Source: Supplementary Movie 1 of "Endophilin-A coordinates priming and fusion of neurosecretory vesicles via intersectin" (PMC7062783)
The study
The authors culture adrenal chromaffin cells from newborn mice, which release hormone from large dense-core vesicles, and compare wild-type cells with cells lacking endophilins, proteins known from endocytosis. They ask what endophilins do in exocytosis and test separately how the cells handle membrane uptake.

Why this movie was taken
It is part of the characterisation of a membrane-uptake assay. One living wild-type chromaffin cell is shown in a single panel, in grey. The signal is mCLING-Atto647, a fluorescent dye that binds to the plasma membrane. The cell was stained for about 1 min and rapidly washed; filming began 30 s after dye addition and lasted 12 min. High-potassium buffer, which stimulates the cell, was added after 2 min. Imaging was by spinning disk confocal at 37 °C, in one plane through the middle of the cell. There are 267 frames, so about 2.7 s apart if evenly spaced; playback is 10 frames per second. No clock, stimulus label or scale bar is evident in the first and last frames.

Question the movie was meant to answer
Where is the membrane dye over time, and does its distribution or the cell's outline change before and after stimulation?

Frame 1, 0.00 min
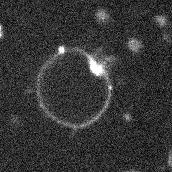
A chromaffin cell stores catecholamines and peptides in large dense-core vesicles. High potassium depolarises such a cell and opens voltage-gated calcium channels, and the calcium that enters drives vesicles to fuse with the plasma membrane. Fusion adds membrane to the surface, and endocytosis normally retrieves it. mCLING follows the retrieval side: it anchors in the outer leaflet and crosses the bilayer poorly, so dye should reach the cytoplasm mainly inside membrane the cell has taken in. The two minutes before potassium arrives give this wild-type cell's resting uptake as a baseline.

At this moment the cell is unstimulated and its dye is still at the surface. The plasma membrane forms a thin, nearly circular, somewhat uneven ring, and the interior shows no puncta above the noise, so little or no detectable uptake has occurred in this plane. The unstained vesicles inside are invisible, as expected if dye has not entered them.

One flank carries an intense mass that presses into the contour, with smaller bright spots elsewhere on the rim. The mass is too bright for a single membrane sheet; it is probably adherent dye-loaded debris or folded membrane, though endocytosed material just beneath the surface cannot be excluded. The blurred spots outside the cell are probably stained debris.

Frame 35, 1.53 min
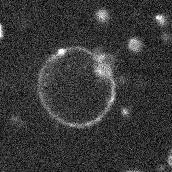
The resting cell still holds nearly all its dye at the plasma membrane, but it gives a first hint of uptake before potassium is due. A faint punctum lies just inside the rim opposite the mass at 1.22–1.40 min, in most but not all frames, then weakens and drifts toward the rim. It lies close to a bright rim spot where a small projection had stood, so it could be a resting endocytic vesicle or a tilted membrane fold. A faint haze in the same cytoplasm could be out-of-focus surface as easily as endosomes.

The main change is at the dye-rich mass, which dims over the first minute and spreads into a diffuse patch straddling the rim. Bleaching is unlikely, because the surrounding membrane and the debris outside brighten slightly over the same time. Adherent or folded material is probably loosening or moving out of the plane; no stained vesicles are seen leaving it inward, which weakens the idea of an endocytic store.

The surface is also mobile: small projections appear and vanish on the flanks, perhaps short filopodia. The profile gains roughly 5% in area, mostly where the flank under the mass rounds out, so this is little evidence of general swelling.

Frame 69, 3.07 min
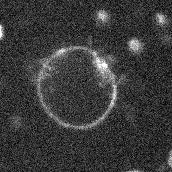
Potassium is due at about 2 min, so the cell has probably been depolarised for about a minute, and it now shows its first persistent internal punctum. It is already faintly present at about 2.0 min, too close to the nominal addition to count as a response, becomes distinct by 2.6–2.8 min and drops out only briefly, as in this frame. Because mCLING crosses membranes poorly, the dye there was probably carried in by an endocytic vesicle or endosome, which wavers in and out of the plane. It cannot separate stimulated retrieval from resting uptake.

Most dye remains in the plasma membrane, with no loss from the rim. The rim opposite the mass becomes ragged, with signal on both sides, suggesting ruffling or folding. The mass tightens around a bright spot, and a second faint punctum recurs just inward of it from about 2.4 min. Local uptake there is somewhat more plausible, though tilted or folded membrane would look similar.

The profile enlarges by roughly 4–5%, now around most of the rim rather than only beneath the mass. Added membrane would fit, but growth had begun before potassium was due, and spreading, unfolding or a small change in plane would also enlarge it. Exocytosis itself is not visible with this dye.

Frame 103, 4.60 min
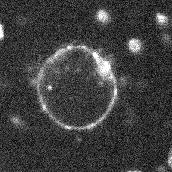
The cell keeps a convincing internalised compartment, about two and a half minutes after potassium was due. The punctum opposite the mass stays near one place, separated from the rim by dark cytoplasm, and can be followed through most of this interval: it is clear at 3.4–3.5 and 3.7–3.8 min, almost lost near 3.85–3.95, clear again from 4.0 and among its brightest now. That steadiness suggests a single endosome wavering through focus beneath the surface, though fusion with other dye-carrying vesicles could also brighten it. Fainter spots recur higher in the nearby cytoplasm, and the haze there gains on the rim, consistent with more uptake but also with membrane just out of focus.

The ragged membrane on that side has smoothed into a continuous rim, so its folds were transient, and fine filopodia-like processes appear briefly at about 3.7 and 4.3–4.4 min. The mass is broader and brighter, but the rim, the debris and the empty background brighten too, so more bound dye or more collected light, rather than new membrane, explains part of this.

Most dye remains at the plasma membrane. The profile has grown by a few percent more, to about a tenth above its starting area, and is levelling off. Net membrane addition is possible; spreading or a change in plane is not excluded.

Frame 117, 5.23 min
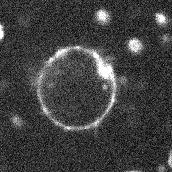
The cell shows internalised membrane on two sides, about three minutes after potassium was due. The endosome-like punctum opposite the mass stays bright and nearly stationary until about 5.05 min, then fades within about 10 s to a faint blur. The nearby rim keeps its dye, so bleaching is unlikely; the compartment has probably drifted out of focus. Fusion back into the surface is less likely, since it is not seen joining the rim.

A second punctum sharpens just inside the rim, next to the mass, at about 5.0 min, is clear at 5.14 and is dimmer now. Dark cytoplasm separates it from the rim, so it is probably endocytosed membrane, which makes uptake near the mass more plausible. However, it is not seen budding, and fainter spots had recurred in the same place at 2.4–3.2 min and from 4.6 min, so it may be an older compartment returning to focus.

At about 4.8 min the rim passes on the inner side of the mass's brightest part, favouring material outside or folded membrane, although the mass later broadens inward. The fainter cytoplasmic spots fade and the haze does not gain on the rim, so internal dye is not visibly accumulating over this half minute. The outline holds at its enlarged size.

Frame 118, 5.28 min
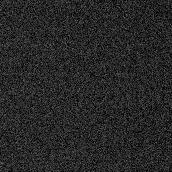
This frame says nothing about the cell's response. Within one frame interval, the dye signal vanishes from the plasma membrane, the bright mass, the internal punctum and the debris outside the cell alike. Endocytosis, membrane shedding or cell death could not remove all of these together and leave no trace, so this is almost certainly a lost exposure, with excitation or detection interrupted. The membrane dye is unseen, not gone. Whether the punctum beside the mass persists, and whether the outline holds, must be judged when signal returns.

The gap is a poor candidate for the moment potassium was added. A similar single blank frame in another film of this study, of a cell treated with Pitstop-2, falls at 14.35 min although its potassium was due at 3 min, so such blanks occur without any link to the stimulus. The nominal 2 min therefore remains the best guess for stimulation here, although nothing in the frames marks it.

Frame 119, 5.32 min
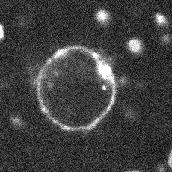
The cell has kept its dye-stained surface and at least one internal compartment through the dark frame. The plasma membrane is again a continuous, nearly circular rim, and the mass on its flank and the debris outside are bright, so the blank was an interruption of imaging, not loss of membrane or dye.

A compact punctum lies in the cytoplasm beside the mass, with a dark gap between it and the rim. It was dimming before the gap and is now sharp, so it is probably the same endosome back in focus; a newly arrived one cannot be excluded, because the gap broke the track. On the opposite side only faint spots and haze remain, probably endosomes mostly out of the plane.

No burst of new puncta or clear change in outline accompanies the gap: the rim lies where it did before, and the punctum has hardly moved. That fits a single lost exposure better than a long pause or a treatment.

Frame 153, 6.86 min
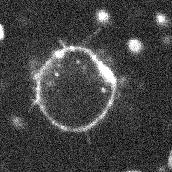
The cell now holds several separate internalised compartments in this plane and extends fine surface processes. Opposite the mass, one punctum is first faint at 5.32 min and then stays visible, near one position, for most of the interval. The other returns where the bright endosome had faded at about 5.1 min: it is clear at 5.7–6.05 min, brief at about 6.5 and only haze now. The punctum beside the mass smears against the rim at about 6.1–6.5 min and is compact again by 6.59. Such recurrence fits endosomes moving slightly in and out of focus, perhaps held loosely by cytoskeleton, better than repeated uptake and fusion. A spot beneath the upper rim, sharp at 6.50 and again now, suggests modest further uptake, though it could have drifted in.

Thin, dye-lined processes now project from several sides, probably actin-based filopodia. Similar ones had appeared briefly at 3.7 and 4.4 min, so this is a more extensive bout of an existing behaviour; a link to potassium is only a guess.

The mass flattens into a long band as its flank straightens, favouring folded or closely adherent membrane. The rim stays stained, and the cell shows no clear net swelling over this interval.

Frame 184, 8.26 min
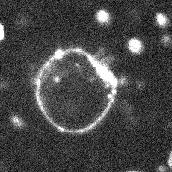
The cell keeps its small set of internal compartments, and one of them has moved to the surface. The endosome beside the mass holds its distance from the rim until 7.76 min, then abuts the plasma membrane from 7.80, covering about a twelfth of the cell's diameter within one frame interval. The rim there barely moves, so the compartment itself probably travelled, and "held loosely" no longer describes it. The step is abrupt enough that a second vesicle at the rim cannot be excluded. It may be recycling, but it still shows as a distinct bulge at 8.26 min, so docking is as likely as fusion. A membrane fold shifting through the plane could look similar.

The spot beneath the upper rim recurs, clearest at 7.8 min, and the deeper punctum opposite the mass fades and returns brighter and larger, through focus or perhaps fusion. No wave of new puncta appears.

The bout of filopodia-like processes subsides, although single ones still flicker into view at about 7.5, 7.7 and 8.1 min. The flank under the thickening mass flattens slightly inward and the upper rim settles a little, so the cell is not swelling.

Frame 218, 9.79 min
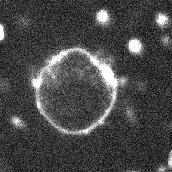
The cell's internal compartments stay few, and the one that had reached the surface does not appear to have fused there. It remains against the rim until about 8.89 min, a stay of about 1.1 min, by the end hardly separable from a bright thickening of the membrane. From 8.93 min a compact punctum lies just inside and backs away over about 10 s, until dark cytoplasm separates it from the rim. The same endosome probably made a transient contact and moved back, so my recycling idea weakens; a newly formed vesicle at that site is possible. It then sits near the rim until 9.38 min and is gone in the next frame, either out of focus or merged with the bright rim spot beside it.

The deeper punctum opposite the mass behaves differently. It holds almost the same position throughout, brightest at 9.3–9.4 min, weak at about 9.5 and recovered by 9.6–9.75. Only the compartment near the mass is lost, so a general focal shift does not explain that loss well. The haze around the deeper punctum is probably out-of-focus endosomes or tilted membrane.

The surface is remodelling nearby: the flank opposite the mass straightens, its bright rim spot spreads into a band, and a second rim spot intensifies. Local membrane folding, perhaps shaped by cortical actin, is likely. The cell shows no net swelling or surge of uptake.

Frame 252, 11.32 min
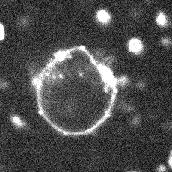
The cell now shows more internal compartments at once than in the previous interval, mostly clustered opposite the mass. Two or more puncta emerge from the haze there from about 10.0–10.2 min and recur in varying number and brightness, which supports that haze being partly out-of-focus endosomes. A sharp punctum deeper in the cytoplasm follows a faint spot in the same place from 10.56 min, so it probably moved into focus. The cytoplasm outside the large dark region has also become about twice as bright relative to the rim as at the start, while the dark region gained far less. Gradual uptake may be filling this side, but one plane cannot separate that from drift and out-of-focus membrane.

Beside the mass, a dye-rich finger reaches inward from about 10.2 min and ends in a rounded knob, which looks almost separate at 10.38–10.47, stays joined or very close through 11.05–11.14, then dims. It could be a membrane infolding or the returning endosome pressed against the surface; no lasting separation is seen.

The surface keeps remodelling: the rim band opposite the mass thickens and grows a small inward spur, while the flank beneath the mass straightens, leaving the upper rim pointed. Cortical actin tension may be pulling it. The lower rim barely changes, so the cell is reshaping locally without clear swelling.

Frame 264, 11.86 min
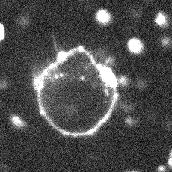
The cell now gives its best candidate for membrane leaving the surface inward. The small spur beneath the bright rim fold opposite the mass pinches down to a punctum at 11.41 min, stands clear of the rim by 11.50–11.59, then moves deeper and dims through 11.77 before being lost. Since the fold itself retracts into a compact rim spot, this is probably scission of an endocytic carrier, though an endosome crossing the plane there would look similar.

The older compartments persist: the deep punctum brightens to 11.77 min, then dims, and the paired ones stay visible. All lie on one side of a large, darker region that is probably the nucleus, which would confine endosomes to the cytoplasm around it. The finger beside the mass remains attached, so it is more likely an infolding.

A thin filopodium-like process appears outside the fold in the last frame. Most dye still marks the plasma membrane, and the outline has become pointed without swelling; the potassium dependence of the uptake remains unresolved.

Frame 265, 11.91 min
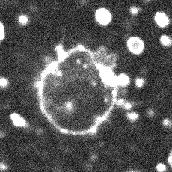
The cell has not reorganised in a single frame interval of about 3 s; the optical section has almost certainly jumped to another level. Debris far from the cell brightens or appears at the same moment, which no cellular process would cause. The new plane is probably nearer the coverslip, where debris and processes tend to lie.

This level holds a different set of probable endosomes: two beneath the upper rim, a faint one inward of the mass, one just inside the rim below it, and a broader, brighter one where only haze showed before. They need not be newly formed, so the earlier plane undercounted internalised membrane. The broad one lies within the dark region I called nucleus, so endosomes are not confined to one side; they may lie above or below it.

The mass now adjoins a bright body outside the cell, favouring adherent material. A beaded process and a thick stub project from the rim, while its slightly smaller outline reflects depth rather than shrinkage.

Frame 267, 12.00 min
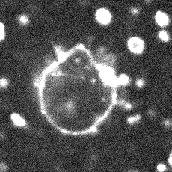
The cell ends the recording with most dye still in its plasma membrane and only a few internal compartments. Over these last seconds the section appears to slip partway back toward its former level: much of the outside debris and the beaded process dim, and the upper rim regains its point. These fast changes therefore reflect depth more than remodelling.

The endosomes shift accordingly. The one inward of the mass sharpens and persists, while one beneath the upper rim and the one just inside the rim below the mass fade. The broad spot in the dark region also dims, supporting a position above or below the nucleus. A faint arc now separates slightly brighter upper cytoplasm from that rounded region. Since mCLING should not reach the nuclear envelope, the arc is probably endosomal membrane crowded against the nucleus, though it is near the noise.

No scission or swelling is seen. The cell has probably internalised modest amounts of membrane, but whether potassium drove this remains unresolved.

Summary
A chromaffin cell balances membrane added by dense-core vesicle fusion with endocytic retrieval; in such cells large infoldings can be taken up in bulk during intense secretion (PMC3788349). mCLING reports the retrieval side: it crosses the bilayer poorly, so internal puncta probably mark internalised membrane. Unstained vesicles and exocytosis itself stay invisible.

At first the dye lined the plasma membrane and an adjoining mass. A faint, short-lived punctum appeared just inside the rim at 1.2–1.4 min, and a persistent one could be followed, with brief dropouts, from about 2.0 to 5.05 min. After one blank frame at 5.28 min, almost certainly a lost exposure, the cell kept its membrane and at least one compartment. Several endosomes were present at 6.86 min; one seemed to reach the surface at 7.80 min and withdraw after 8.89. Filopodia-like processes came and went from early on. By 11.32 min compartments clustered on one side of a dark, probably nuclear region, and at 11.4–11.6 min a spur may have pinched off. From 11.91 min a focal jump exposed other endosomes. Most dye remained at the surface throughout.

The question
The movie answers partly. Dye location is clear: almost entirely plasma membrane at 0.00 min, then plasma membrane plus a few internal puncta (4.60, 6.86, 11.32, 12.00 min). The rim, the debris and the empty background all brighten about 2.2- to 2.6-fold, so later puncta are easier to see. Cytoplasmic haze gains more, from about 0.2 to 0.46 of the rim signal outside the dark region, suggesting added internal dye. However, haze also gained on the rim in the study's film of a cell treated with Pitstop-2 to block endocytosis, so haze alone does not prove uptake.

The outline does change. Its profile grows by about a tenth, mainly before 4.5 min, then nearly levels off while the upper rim becomes pointed. Growth starts before potassium was due and is fastest around it; membrane addition, spreading and a shift in plane are not separated. The Pitstop-2 cell's profile grew by about 80% over 15 min, also starting before its potassium. Continued retrieval limiting growth in the present cell would fit that contrast, but these are two single cells.

Before versus after stimulation is not resolved. The blank frame probably does not mark potassium, since the Pitstop-2 film has a similar blank far from its addition. By nominal timing most puncta follow potassium, but the faint first one precedes it and the persistent one begins almost with it. One cell without an unstimulated control cannot show potassium dependence.

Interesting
1. An endosome appeared to step to the plasma membrane within one frame interval, stay against it for about 1.1 min and back away over about 10 s (7.80–9.07 min). This could be reversible docking or tethering. Confidence is low to moderate, because a fold or a second vesicle could look alike. Fast volumetric imaging with a Rab11 or Rab5 marker would track its identity and any fusion.

2. A surface spur seemed to become a free punctum beside a retracting membrane fold (11.4–11.6 min). Large folds might feed bulk uptake. Confidence is low to moderate, as this was one event in one plane. Dynamin or actin inhibition, with dextran and a membrane-impermeant quencher, would test scission.

3. Endosomes and haze gathered where the fold was, on one side of the dark region (11.32 min). This could reflect local uptake or a perinuclear recycling centre. Confidence is moderate for clustering, low for cause, since the final focal jump revealed endosomes elsewhere. Nuclear, microtubule and Rab11 labels in three dimensions, with nocodazole, would distinguish these.

